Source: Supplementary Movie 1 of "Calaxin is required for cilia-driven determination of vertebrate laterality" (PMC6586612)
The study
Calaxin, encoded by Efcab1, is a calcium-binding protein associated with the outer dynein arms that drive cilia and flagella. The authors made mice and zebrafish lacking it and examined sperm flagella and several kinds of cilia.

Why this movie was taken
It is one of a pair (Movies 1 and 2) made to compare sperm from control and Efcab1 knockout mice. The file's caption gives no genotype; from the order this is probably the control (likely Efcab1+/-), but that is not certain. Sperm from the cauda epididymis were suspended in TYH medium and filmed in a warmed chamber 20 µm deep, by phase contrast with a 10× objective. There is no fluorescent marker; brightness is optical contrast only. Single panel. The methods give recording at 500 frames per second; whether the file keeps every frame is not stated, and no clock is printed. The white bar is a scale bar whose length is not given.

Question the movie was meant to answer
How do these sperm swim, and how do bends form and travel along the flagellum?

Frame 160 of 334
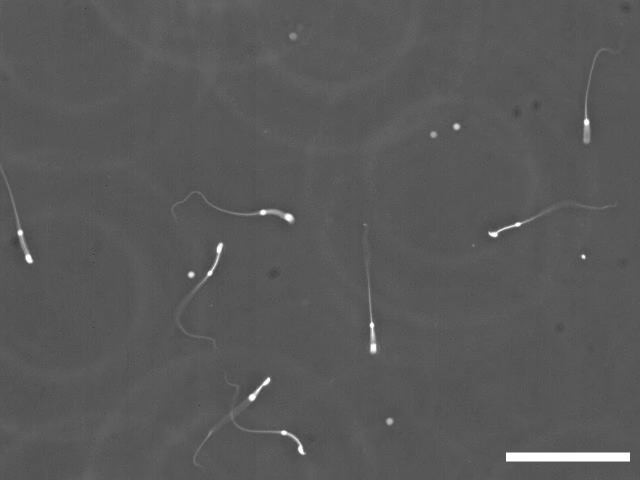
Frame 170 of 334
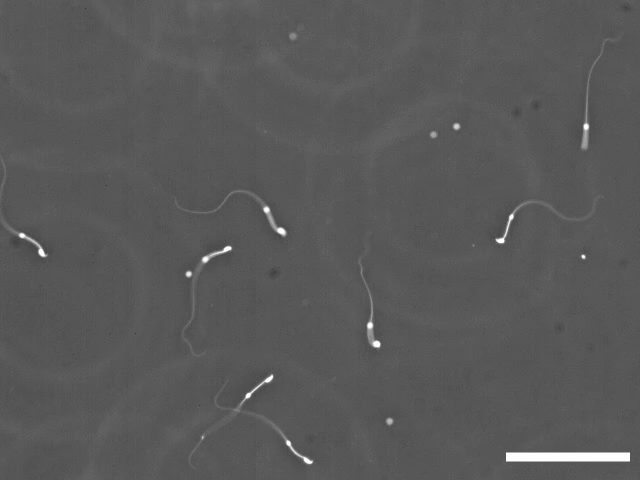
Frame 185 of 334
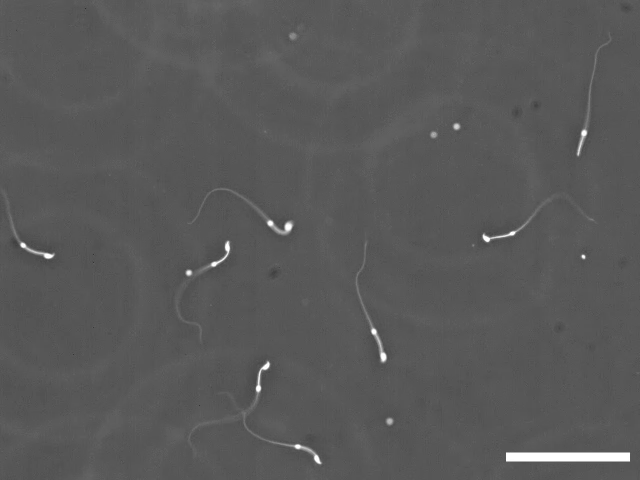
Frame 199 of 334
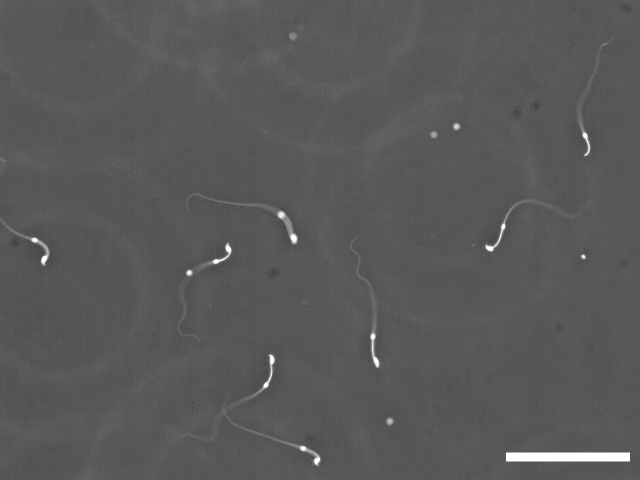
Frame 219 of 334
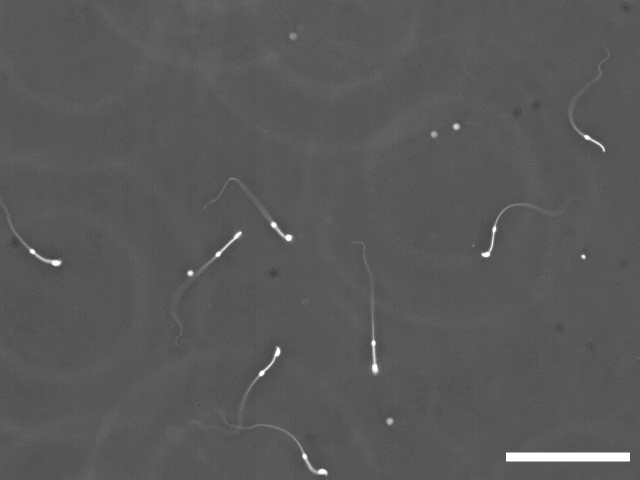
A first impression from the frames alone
The principal piece seems to cycle about every 18-20 frames while the midpiece stays hooked, so bends may start beyond the midpiece. In the sampled frames the midpiece keeps one hook with little change at 181, 185, 191, 199 and 210. Over the same frames the distal tail goes from wavy (181) to a smooth arc (191), to tight waves (199-200), and back to a smooth arc (210). That is about two distal cycles during one midpiece hold. The notes recorded that distal bends continue during holds, but not that they may outnumber midpiece reversals. If they do, those bends cannot all be handed down from the midpiece, and the principal piece would be starting its own bends or running at a multiple of the midpiece rhythm. The cycle estimate comes from sparse frames and could be aliased. A small oscillation on top of the static hook, or out-of-plane motion, could also produce it.

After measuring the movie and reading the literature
Mouse sperm tail-ends beat while the midpiece holds
In the mouse sperm traced here, the far part of the tail keeps sending out quick bends while the part next to the head stays almost still, but whether those bends are truly started in the tail or grow from a tiny motion near the head is not settled.

The first reader saw a sperm whose midpiece stayed hooked while its tail changed shape, guessed a tail cycle of 18-20 frames, and suggested that the bends may start beyond the midpiece. The first part is right, the number is wrong, and the last part is only partly supported.

Traced frame by frame, the focal sperm shows two midpiece holds with six and nine distal turning points and one each in the midpiece; the distal period is about 8.5 frames. Consecutive frames show bends running out past a still hook. The 18-20 frame figure came from sampling about every second cycle. Choosing quiet intervals favours a low midpiece count, but the distal rate is the same inside and outside holds. Across whole tracks, distal turning points outnumber midpiece ones in 7 of 7 sperm in two movies, and in 16 of 17 holds; one hold was 3 to 3. The period is not universal: it was 7-9 frames in 3 of 6 sperm with holds and 12-15 frames in the other three.

Where the bends begin is the harder question, and evidence points both ways. Against independence, restricting the test to holds gave a midpiece-tail correlation in the focal sperm above chance at a 20-frame delay, close to the travel time of the bends; KO_left passed narrowly. For independence, following the bends backward at their measured speed, with the correct sign, lost them before the midpiece in 3 of 3 sperm tested: continuous to 70, 34 and 58 px from the head tip, but absent at 10-28 px. In two probable knockout sperm a midpiece oscillation of 1.5 degrees would have been detected and was not; sensitivity was marginal or absent in four control sperm. The small round body corrupts the focal trace near 45-65 px, so that sperm cannot place the origin.

What is seen is a rate mismatch and the arc length at which bends become measurable. What is untested is where the motors generate them. A tiny proximal bend growing along a softening tail remains possible.

The source paper reports arrested pro-hook bends in knockouts and shows distal lines fanning out beyond a held bundle, but plots curvature only at 50 um. The nearest known case is CatSperz-null mouse sperm, rigid to midway and beating distally; a faster component near the tip of a wild-type sperm is also known. What remains new is the brief, two-rate form. Clean sperm, filmed larger and in 3D, would settle the origin.

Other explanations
1. Handed down from a small midpiece oscillation. For: focal lag-20 correlation (0.67 vs 0.54), KO_left 0.39 vs 0.36. Against: nothing at the predicted lag and sign at 10-28 px in 3 of 3 sperm tested; amplitude gap in 2 knockout sperm. A sub-degree bend growing along a softening tail would escape. About 0.3.

2. The round body pins the tail. It distorts the focal trace at 45-65 px, exactly where onset matters, so the focal onset is poorly placed. Against as the cause: 5 distal to 2 midpiece extrema in frames 151-175, mostly before contact; 6 of 6 other sperm show the mismatch. About 0.03.

3. Changing projection of one slow bend. Against: curvature of alternating sign moves tipward while head and hook are unchanged. Some out-of-plane motion is possible. About 0.05.

4. A multiple of the midpiece rhythm. 4 of 7 sperm exceed the null for some n, but weakly (max 0.11-0.26) and with different n (3, 1, 6, 4) out of 8 tried; 3 of 7, including focal, show none. About 0.07.

5. Aliasing, encoding or tracing. An encoder step occurs every 30 frames, not 8; motionless sperm 0.1-0.6 deg. Rejected for the wave; sparse sampling does explain 18-20.

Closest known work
Nearest, opened: PMC5362262 (CatSper-zeta, eLife 2017). CatSperz-null mouse sperm are rigid from midpiece to midway down the principal piece and, after 90 min, beat 'only at the very distal end'. Same: quiet proximal part, beating distal part. Differs: a mutant with lasting rigidity; no distal rate in passages read. Left as new: brief holds, two rates measured in one cell, in a probable-control movie and a probable calaxin-knockout movie.

PMC6357160 (SpermQ; opened): a tethered wild-type mouse sperm, 11 Hz along the flagellum and a secondary 23 Hz peak near the tip. Same: faster component near the tip. Differs: about a second harmonic, no hold.

PMC8159377 (opened in passages): a single beat cycle per tethered mouse sperm. PMC4354980 (opened in passages): single beat rates of about 3-9 Hz in mouse sperm; no separate distal rate. PMC10061002 (opened in passages): calaxin inhibition suppresses the reverse bend in Ciona. PMC4990900 (opened in passages): beating modes on the egg; not a midpiece/distal split. PMC5680276 (abstract only): human sperm second harmonic. PMC4749303 (abstract only): bull sperm models.

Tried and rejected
- My earlier reading that bends first arise in the mid-principal piece is withdrawn: signed lag tracing follows them to 34 px in KO_left and 58 px in KO_lowleft.
- The whole-track correlation (focal |r| 0.23, not significant) hid the hold-only result (0.67). Whole-track KO_lowleft was already above its null (0.37 vs 0.25 at lag 21).
- A check used merged or hand-set holds (focal 179-214; KO_left 12-72 and 91-151; right 90-138); checks used automatic ones.
- 50-70 px leads the distal segment above chance in 4 of 7 sperm (right, upleft, KO_left, KO_lowleft).
- Batch tracing failed once, rerun in 13-15; a fourth Movie 2 sperm was not reached.
- KO_lowleft and upleft values at 112-124 px in a check contain trace or wrap errors and are not used; frames 303-334 of the focal trace are not used.
- KO_midleft, centre, right and upleft were not lag-traced in a check. Scale bar not calibrated.

